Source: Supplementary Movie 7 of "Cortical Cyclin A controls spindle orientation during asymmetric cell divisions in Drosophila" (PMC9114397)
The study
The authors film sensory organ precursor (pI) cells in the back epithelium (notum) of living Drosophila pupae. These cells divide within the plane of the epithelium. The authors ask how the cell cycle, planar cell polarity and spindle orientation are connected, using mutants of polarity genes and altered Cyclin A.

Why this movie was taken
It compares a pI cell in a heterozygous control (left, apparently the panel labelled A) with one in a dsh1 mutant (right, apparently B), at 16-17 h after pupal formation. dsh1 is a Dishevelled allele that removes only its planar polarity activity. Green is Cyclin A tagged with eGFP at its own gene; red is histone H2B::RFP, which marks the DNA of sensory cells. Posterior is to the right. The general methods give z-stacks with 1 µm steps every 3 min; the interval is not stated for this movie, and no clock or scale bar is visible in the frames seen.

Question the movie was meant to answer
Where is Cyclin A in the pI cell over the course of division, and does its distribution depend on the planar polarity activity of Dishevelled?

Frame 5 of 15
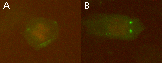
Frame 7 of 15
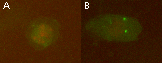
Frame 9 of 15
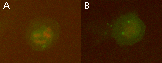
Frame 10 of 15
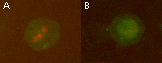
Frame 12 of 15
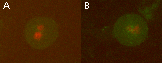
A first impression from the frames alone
The Cyclin A crescent shrinks during nuclear import, then partly re-extends after nuclear envelope breakdown. Seen: the arc fades to a faint patch as nuclear Cyclin A rises (frames 5-8). It stays a compact patch in frames 9-10, lengthens along the margin in frame 11 once the nuclear pool has mixed with the cytoplasm, and is gone by frame 12. The notes call it a remnant, but a remnant should only shrink. Inference: cortical sites may persist and be reloaded from the released nuclear pool, with nucleus and cortex competing for the same Cyclin A until destruction empties both. A focus shift, or the rounded cortex moving into the plane, could look the same.

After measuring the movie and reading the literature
Late Cyclin A patch: perhaps a spindle pole
In the one control cell of this movie, a small edge patch of Cyclin A lengthens for one frame after the nucleus opens, but it may well be a spindle pole or leftover crescent, and nothing here shows that it is refilled from the nucleus.

What is missing comes first. This movie has no centrosome marker and no z-stack, so it cannot decide whether a late Cyclin A patch is cortex or spindle pole, and nothing in it traces molecules from nucleus to cortex. Everything below on cause is inference.

What is seen, in one control cell: the Cyclin A arc at the lower-right cortex fades as Cyclin A enters the nucleus, from 13.6 px in frame 5 to 4.4 px in frame 9. The patch then measures 6.8 px and 11.2 px in frames 10 and 11 and is nearly gone in frame 12. Its excess rises from 282±41 to 466±37 over frames 9-11. Pasting the frame-11 arc into earlier frames returns 8-14 px, so nuclear glare alone does not explain the short patch. At a strict threshold, however, length goes only from 3.6 to 5.7 px and excess from 233 to 257.

The idea that the crescent is refilled from the nucleus is not supported. In Movie 4 the posterior excess holds at 3815-3986 through frames 9-11 and falls to 1659 and 479 once the nucleus has opened; in Movie 5, a dgo mutant, the late patch dwindles from 531 to 136. Fixed control cells show no evident crescent at the spindle stage. These are one live cell per movie.

The commonest-sense alternative is a spindle pole. In Movie 1 the crescent disappears while a compact spot persists, reaches the cortex and lengthens from 4.2 to 7.5 px as its signal falls overall; Fig. 1d stars that spot as a centrosome. One result cuts the other way: at strict thresholds its signal rises for one frame after breakdown, 824±63 to 1098±85. In the main movie a spot opposite the patch can be followed, but a match this good arises by chance with probability 0.13-0.29 per frame, the second centrosome's path is only glimpsed, the axis is about 19 degrees from the plate normal, and the dsh1 cell shows no arc at its poles. I therefore give the pole about 50%, residual crescent brought into view by rounding 30%, reloading 10% and noise or glare 10%.

The source paper already states that cortical Cyclin A 'spread farther around the cell cortex and disappeared' and marks centrosomes into metaphase. The Meru study reports posterior colocalisation until metaphase, a possible docking site, with no reloading in the passages read. What remains is a one-frame change in one cell. A centrosome marker with the original stacks would settle its identity.

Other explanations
(a) Residual crescent brought into view by rounding, or a projection/focus change: about 30%. For: the cell rounds between frames 8 and 10, the patch keeps the crescent's position, frame 11 looks like two abutting segments, and the paper says the cortical pool spreads before it disappears. Against: the same cortex must look shorter at 9-10 and longer at 11. May coexist with a pole.
(b) Crescent reloaded from the released nuclear pool: about 10%. For: +184±55 over frames 9-11; in Movie 1 the spot's signal also rises for one frame after breakdown at strict thresholds (frames 22-23: 824±63 to 1098±85 at 50%, 553±55 to 971±74 at 60%; not significant at 40%, 1239±88 to 1315±107), though at the starred spot. Against: Movie 4 posterior excess in frames 8-13 is 6890, 3815, 3986, 3757, 1659, 479, falling when the nuclear pool is released between 11 and 12; its bright-pixel count rises to 65 at frame 11, while the nucleus is still bright. Movie 5, frames 44-46: 531, 334, 136.
(c) Noise or nuclear glare shortening the patch at 8-10: about 10%. The injection control speaks against it as the whole cause.

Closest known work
PMC9114397 (source, opened): same cells and reporter. Same: centrosomal CycA, and spread then loss of cortical CycA around the end of prophase. Differs: no rebound described, no test of exchange between nucleus and cortex.
PMC12084343 (Meru, EMBO J 2025, opened): CycA-GFP colocalises with Meru at the posterior cortex, 'persisted until metaphase'; Meru's CycA-docking motif supports the crescent. Differs: the passages read report no reloading after envelope breakdown.
PMC4331435 (opened): CycA drives ER clustering at spindle poles in embryos; only loosely related.
Other hits were seen only as title and opening of abstract. What is left as new: at most a one-frame lengthening in one cell, of uncertain identity.

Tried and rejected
Rim-sector thresholding: mask leaked; discarded. Ray-based depth: patch about 5.5-7 px inside the 5-grey-level edge at frames 10-11 versus 5-6.5 px for the crescent at 4-5; cannot tell pole from cortex. Fixed-radius sectors: circle did not follow the cell. Antipodal-spot geometry as proof of a pole: demoted by the chance test. Bleaching, drift or rescaling: stable background. Movie 5 frame 43 and dsh1 frame 11 segmentations failed from nuclear glare and were not used. Movie 6 cells too small; Movie 2 shows daughter cells, only viewed.

